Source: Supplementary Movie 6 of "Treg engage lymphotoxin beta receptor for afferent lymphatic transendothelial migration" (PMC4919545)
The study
The authors ask how mouse regulatory T cells (Treg) move from tissue into lymphatic vessels and on to lymph nodes, and test the roles of lymphotoxin, its receptor and the adhesion molecule VCAM-1.

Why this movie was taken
It is the antibody-blocked half of a pair; the other half used a control antibody (Rat IgG2a). Wild-type C57BL/6 Treg, labelled with the dye eFluor 670, were injected into the ear of a C57BL/6 mouse together with a blocking antibody to VCAM-1. Lymphatic vessels had been labelled 6 h earlier with Alexa 488 anti-LYVE-1. The ear was removed 4 h after cell injection, kept in saline at 37 °C and filmed by confocal microscopy (20x water lens). Single panel. Green should be LYVE-1 and cyan the Treg; the display colours are inferred from the dyes, not stated. Z-stacks 18–24 µm high were taken once per minute for 30 min. No clock is printed. Scale bar 32 µm.

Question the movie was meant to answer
How do Treg near lymphatic vessels move, in speed and distance, when VCAM-1 is blocked?

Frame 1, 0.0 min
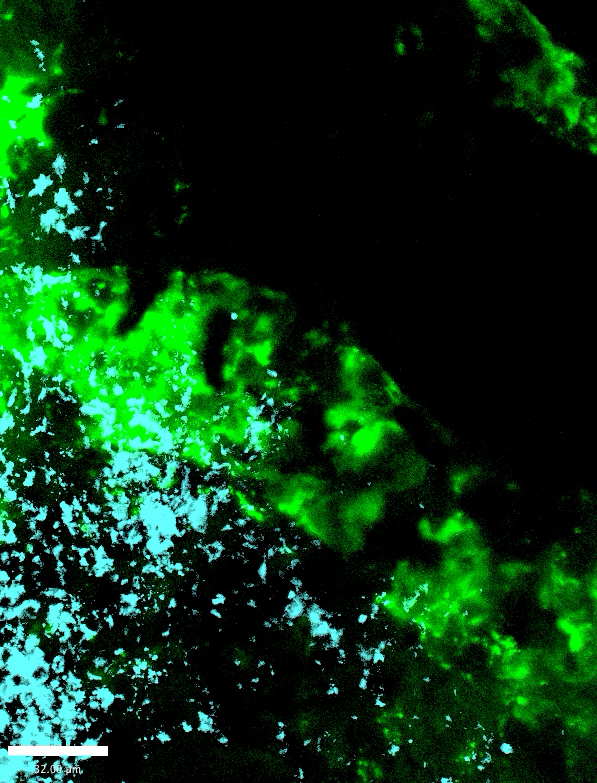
Regulatory T cells leave skin by crawling through the interstitium to initial lymphatics, squeezing between the overlapping endothelial cells, and draining with lymph to the node. From other work, lymphatic endothelium guides T cells with chemokines such as CCL21, and VCAM-1 on endothelium can bind the integrin α4β1 on T cells. Treg also carry lymphotoxin, which can signal through the lymphotoxin-β receptor on lymphatic endothelial cells. Blocking VCAM-1 here asks whether that adhesion gives Treg grip for crawling, holds them back at the vessel, or helps them cross it.

Four hours after injection, many Treg remain in the tissue, crowded along one flank of a broad LYVE-1-positive lymphatic that runs obliquely through the ear; the tissue on its other flank is almost empty, probably reflecting where the cells were deposited. Some Treg signal overlaps the vessel wall, so cells have reached it despite the antibody, but a projected stack cannot separate cells inside the lumen from those above or below. LYVE-1 is patchy, perhaps from uneven antibody access, and some may mark macrophages. Many Treg-dye patches are smaller than a whole lymphocyte, so some may be cell fragments or partly detected cells. One frame says nothing yet about motility.

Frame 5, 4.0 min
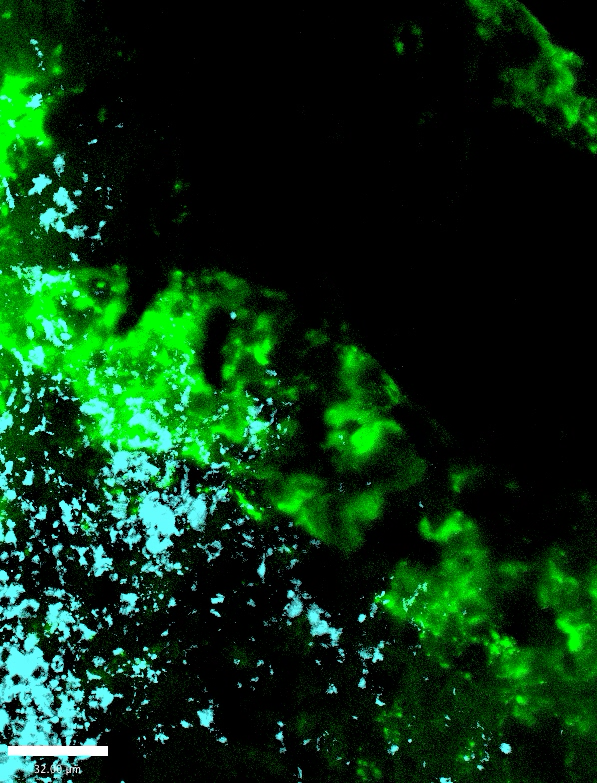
The Treg do not crawl over these four minutes, although something else in the tissue appears to move. Apart from a shared tissue drift of about 0.3 µm, patches on the LYVE-1-positive wall, in the clusters beside it and farther out keep their places, and I see none enter or slide along the vessel. Treg-dye area falls by just under a tenth, mainly by thinning at patch edges. In sparse tissue about 50 µm from the lymphatic, however, three patches spread over 15 µm deform one after another at 1, 2 and 3 min. The largest is pushed about 3 µm and is springing back by 4 min. A disturbance passing at 7–8 µm per minute has the speed of a crawling leukocyte, so an unlabelled or dye-poor cell probably squeezed past; a local tissue twitch is possible.

The Treg stillness fits a loss of grip when VCAM-1 is blocked, but Treg far from the endothelium are equally still, so lost adhesion to the vessel is probably not the whole explanation. In uninflamed mouse skin, only about 8.5% of resident Treg average 2 µm per minute or more (PMC8143438), so low motility alone need not mean a block. Poor cell health, or dye left in debris or phagocytes, could also explain it.

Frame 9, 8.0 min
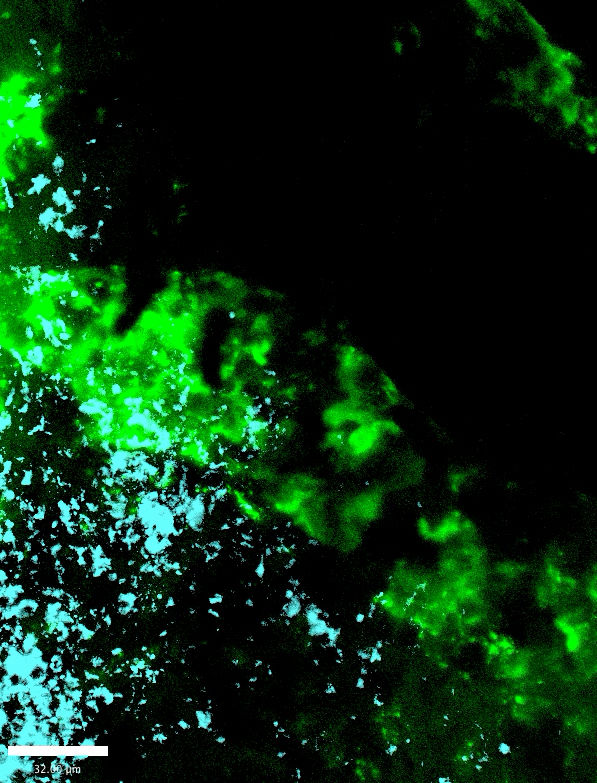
The Treg remain arrested for another four minutes, and the way disturbed patches recover shows that they are passively held. Cells overlapping the LYVE-1-positive wall, the dense group outside it and scattered cells deeper in the tissue all hold their positions. The patches that were pushed aside at 3 min have settled to within about 1 µm of their starting places by 6 min. Such recoil suggests that labelled material is tethered in elastic matrix and was shoved, rather than crawling itself. At 7–8 min a dark notch opens in one edge of a labelled patch about 7 µm across, some 60 µm from the lymphatic. Something unlabelled may be pushing into it.

The Treg outlines add a clue. A T cell that had lost only traction would be expected to keep pushing out and retracting protrusions. Here the outlines persist, with no sustained extension or rounding, while Treg dye thins steadily at weak edges, its area down by nearly a fifth since the start. This fits bleaching or slow depth drift, and suggests quiescent or damaged cells, or dye held in fragments or phagocytes. Slow movement in depth would be hidden in this view.

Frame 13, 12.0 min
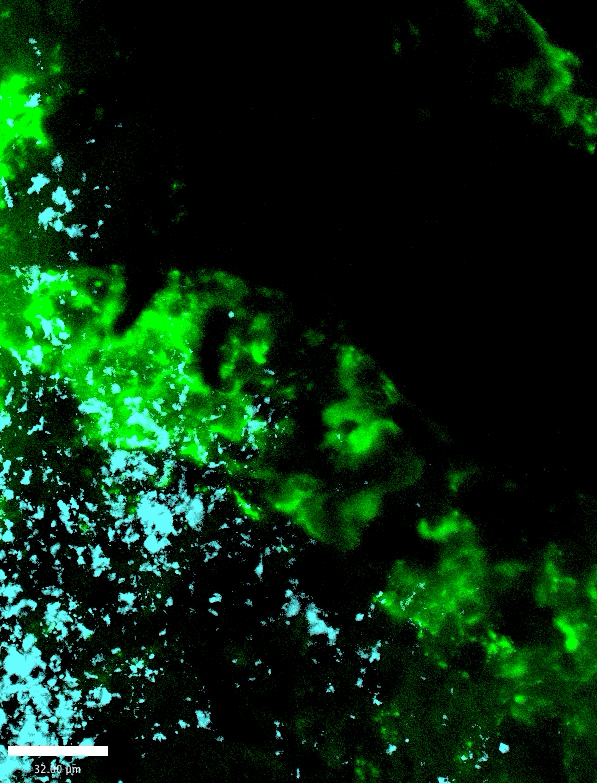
The Treg still do not crawl, but one labelled patch is split open and then closes again, probably by another cell passing through. Between 8 and 9 min the notch in the 7 µm patch at the edge of the densest deposit extends right across it. By 9–10 min a dark channel a little over 2 µm wide separates two halves, while neighbouring patches stay put. By 11 min the halves have rejoined in nearly their old outline. An unlabelled or dye-poor leukocyte wedging through the deposit would do this, although the intruder itself is not seen. The recoil again suggests labelled material held passively in the tissue, and it implies that some cell in this ear can still exert force.

Elsewhere the Treg and the lymphatic drift together by only about 1 µm, and most patches have moved less than 0.5 µm relative to the wall in twelve minutes. No Treg visibly crosses it. A small tapered patch in the sparse tissue has the polarised look of a migrating cell, yet its tail neither retracts nor swings and its broad end does not advance. That slightly strengthens the case for inactive cells or retained dye, but does not exclude an effect of VCAM-1 blockade.

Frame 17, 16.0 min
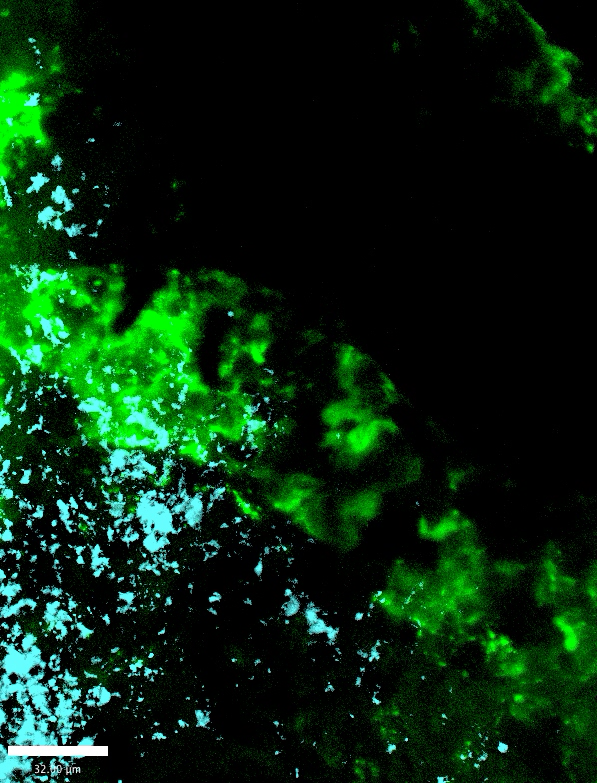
The Treg remain arrested, and their stillness shows that they are held in place as well as not crawling. The small dye-positive speck beside the slit-like LYVE-1-poor gap in the lymphatic keeps its position through every minute. It is under 2 µm across, so it is probably a fragment, and one floating free in fluid should jiggle by several micrometres per minute from thermal motion alone. It is therefore probably stuck to endothelium or matrix, or enclosed in another cell.

Treg patches overlapping the wall likewise neither drift nor detach, so VCAM-1 blockade has not visibly released them. Other integrin ligands such as ICAM-1, or simple confinement by matrix, could still hold them. Some faint wisps of Treg signal outside the wall thin out with no gain nearby, which fits bleaching or weak detection better than retracting protrusions. No cell visibly crosses the endothelium.

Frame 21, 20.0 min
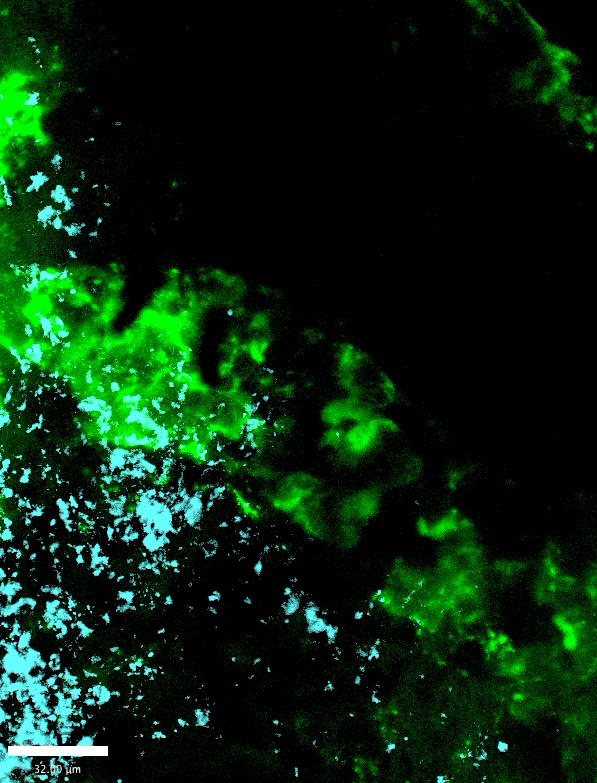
The Treg on and beside the lymphatic stay arrested, but the densest deposit, about 45 µm from the vessel, is disturbed by something moving through it. The deposit contains rounded dye-free gaps roughly 4 µm across. One of them abruptly widens at 17 min, a dark channel appears beyond it at 18 min, and at 19 min the opening cuts under a bright patch at the deposit's margin, flattening it. By 20 min the channel has closed behind and the patch is re-forming, still tilted and about 1.5 µm out of place. The opening advances some 2–6 µm per minute.

This is probably an unlabelled or dye-poor leukocyte forcing its way between labelled bodies, since dye reappears where it has passed; I infer the cell from the displaced dye and do not see it. If so, cells can still crawl in this excised ear with the antibody present, so lack of oxygen or a tissue-wide inability to move is a weaker explanation for the still Treg. The labelled bodies themselves give way and return rather than migrate, which again fits inactive Treg, fragments or dye in sessile phagocytes. No Treg visibly crosses the endothelium.

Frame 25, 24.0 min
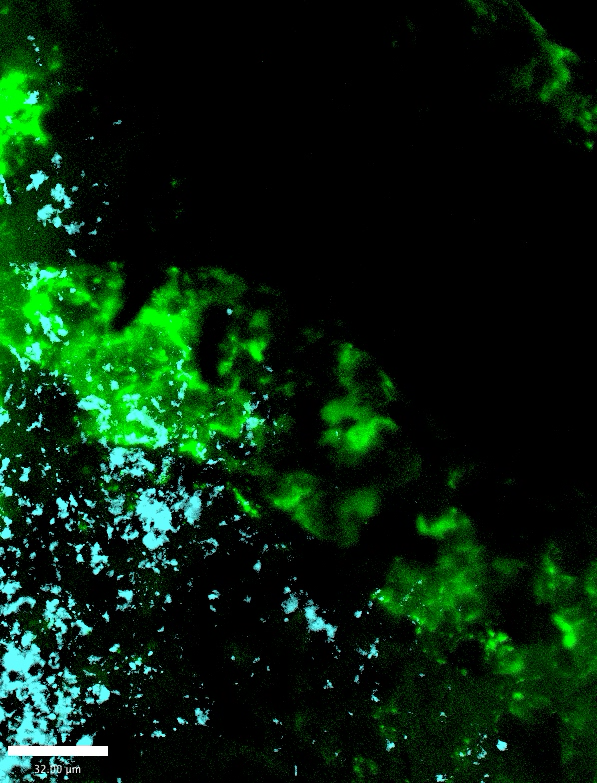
Most Treg stay arrested, while the disturbance seems to leave the dense deposit and travel on through the tissue beside it. At 21 min a compact dye-positive body appears against the bright patch that was flattened earlier. At 22 min it stands free, about 2 µm across and 2 µm farther on, and by 23 min it is gone from that place. At 23–24 min a neighbouring faint patch is drawn out into a streak, and two weak patches farther along brighten. The small body may be a dye fragment pushed or carried by the same unseen crawling cell, possibly a phagocyte, or part of a poorly labelled Treg. It is too small to count as a whole lymphocyte.

The bright patch itself has recovered its former place and shape. So has a small ring of Treg dye nearby, roughly 4–6 µm across, which keeps its open centre and outline despite the passing disturbance. The ring may be thin cytoplasm around a lymphocyte nucleus, a dead cell's remnant or dye around another cell's compartment. Its fixed shape adds modest support for inactive cells or retained dye. Patches on the LYVE-1-positive wall do not move, and none visibly crosses the endothelium.

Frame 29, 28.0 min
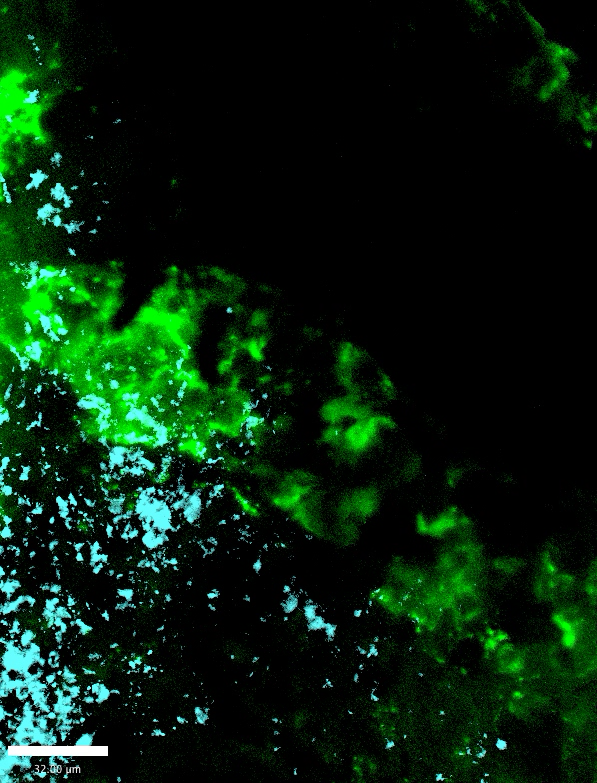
The Treg remain arrested through 28 minutes, with no approach to the lymphatic, crawling along it or visible crossing. Patches on the LYVE-1-positive wall, in the clump just outside it and in the tissue keep the same spacing; most have moved less than 0.5 µm relative to the wall since the start, a net speed near 0.02 µm per minute. The drawn-out streak beside the dense deposit now stays in place, and no further patch is visibly pushed aside.

Weak Treg patches shrink in place across the whole field, so that Treg-dye area is down by about two fifths since the start, and LYVE-1 fades too. Fading of both labels fits bleaching or slight depth drift better than departing cells, although a move out of the imaged depth cannot be excluded.

If VCAM-1 blockade only prevented crossing, Treg should still wander and probe outside the wall; if it removed traction, some might still change shape. The only changes of shape seen were brief pushes from which patches mostly recoiled. The block may contribute, but poor viability or retained dye remains plausible, and because many patches are smaller than cells, their tracks may not measure Treg speed.

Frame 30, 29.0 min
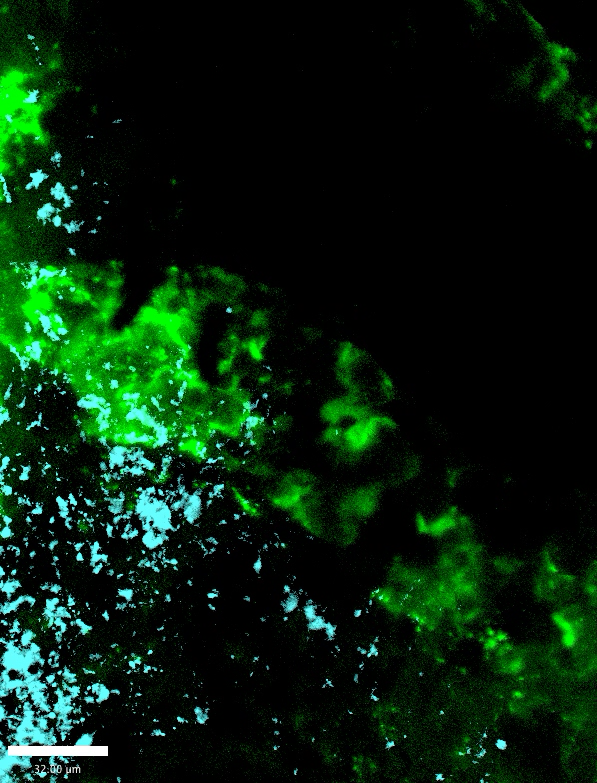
The Treg end the recording in the places where they began it, arrested both beside the lymphatic and away from it. Over this last minute, patches on the LYVE-1-positive wall, in the clump outside it and in the dense deposit match almost point for point, with shifts of less than 0.2 µm and only speckled flicker at weak edges. This minute therefore contains no back-and-forth steps, unlike the earlier minutes when a few patches far from the wall were pushed out and sprang back.

The movie shows labelled Treg with almost no speed or distance, and no visible entry into the vessel, while VCAM-1 is blocked. In the paired control-antibody ear, some Treg near the lymphatic crawl several micrometres and change shape, while others stay put. That contrast favours VCAM-1 supporting Treg motility, and makes the excised ear alone an unlikely cause of the arrest. With one ear of each kind, however, a difference in cell health or in how much dye sits in debris or phagocytes could give the same result, and arrest far from the wall means that the effect need not lie at the endothelium.

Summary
Treg normally leave skin by crawling through matrix to initial lymphatics and squeezing between endothelial cells, guided by chemokines such as CCL21. VCAM-1 on endothelium can bind the T cell integrin α4β1, so blocking it could remove grip, retention or help with crossing.

At 0 min, Treg dye fills the tissue along one flank of a patchy LYVE-1-positive lymphatic and overlaps its near wall, so labelled material is at the vessel despite the block. From 0 to 29 min it stays arrested, on the wall, just outside it and tens of micrometres away. Treg patches and vessel drift together by about 2 µm; relative to the wall most patches move less than 0.5 µm. None visibly crawls, crosses or detaches. Treg-dye area falls by about two fifths and LYVE-1 fades, probably through bleaching or depth drift.

The exceptions lie 45–60 µm from the vessel. Patches are pushed in turn at 1–3 min, one is split at 9–10 min and rejoins by 11 min, and a gap travels through the densest deposit at 17–20 min, followed by a small moving dye body at 21–22 min. Most displaced patches recoil. Unlabelled or dye-poor cells probably squeezed through them at about 2–8 µm per minute.

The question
The movie answers the descriptive question. With VCAM-1 blocked, Treg patches near the lymphatic have almost no in-plane distance or speed: after allowing for drift, a net of about 0.02 µm per minute.

In the paired control-antibody ear, some Treg near the lymphatic crawl several micrometres and reshape, while others, including cells over the vessel, stay still. Over four minutes, 2–13% of control Treg signal appears more than 3 µm from where any was before, against about 0.1% or less here. This supports a role for VCAM-1 in Treg motility but does not prove it: there is one ear of each kind, the Treg deposit here is much denser, many patches are smaller than cells, viability is unknown and motion in depth is hidden. Neither pace nor arrest shows whether crossing itself needs VCAM-1.

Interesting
1. Treg arrest does not depend on distance from the lymphatic. VCAM-1 on stromal cells might support crawling throughout the tissue, or the cells may be unhealthy. Resting skin is also a slow setting: only about 8.5% of resident Treg there average 2 µm per minute or more (PMC8143438). I am confident of the pattern, not the cause. A viability dye, stromal VCAM-1 staining and an α4-integrin block on Treg would test this.

2. Something apparently unlabelled moves through the deposit while labelled patches yield and spring back. It may be a host leukocyte, a phagocyte carrying a little dye, or a poorly labelled Treg. I am confident that the patches are displaced, and moderately confident that a crawling cell does it. Imaging with a host-leukocyte reporter would identify it and show whether other cells still crawl with VCAM-1 blocked.

3. Many Treg-dye patches are subcellular, and one forms a small ring. They could be dying Treg, dye taken up by phagocytes, or partly detected live cells. I am moderately sure that not every patch is an intact cell. Foxp3-reporter Treg with nuclear and macrophage markers would distinguish these.

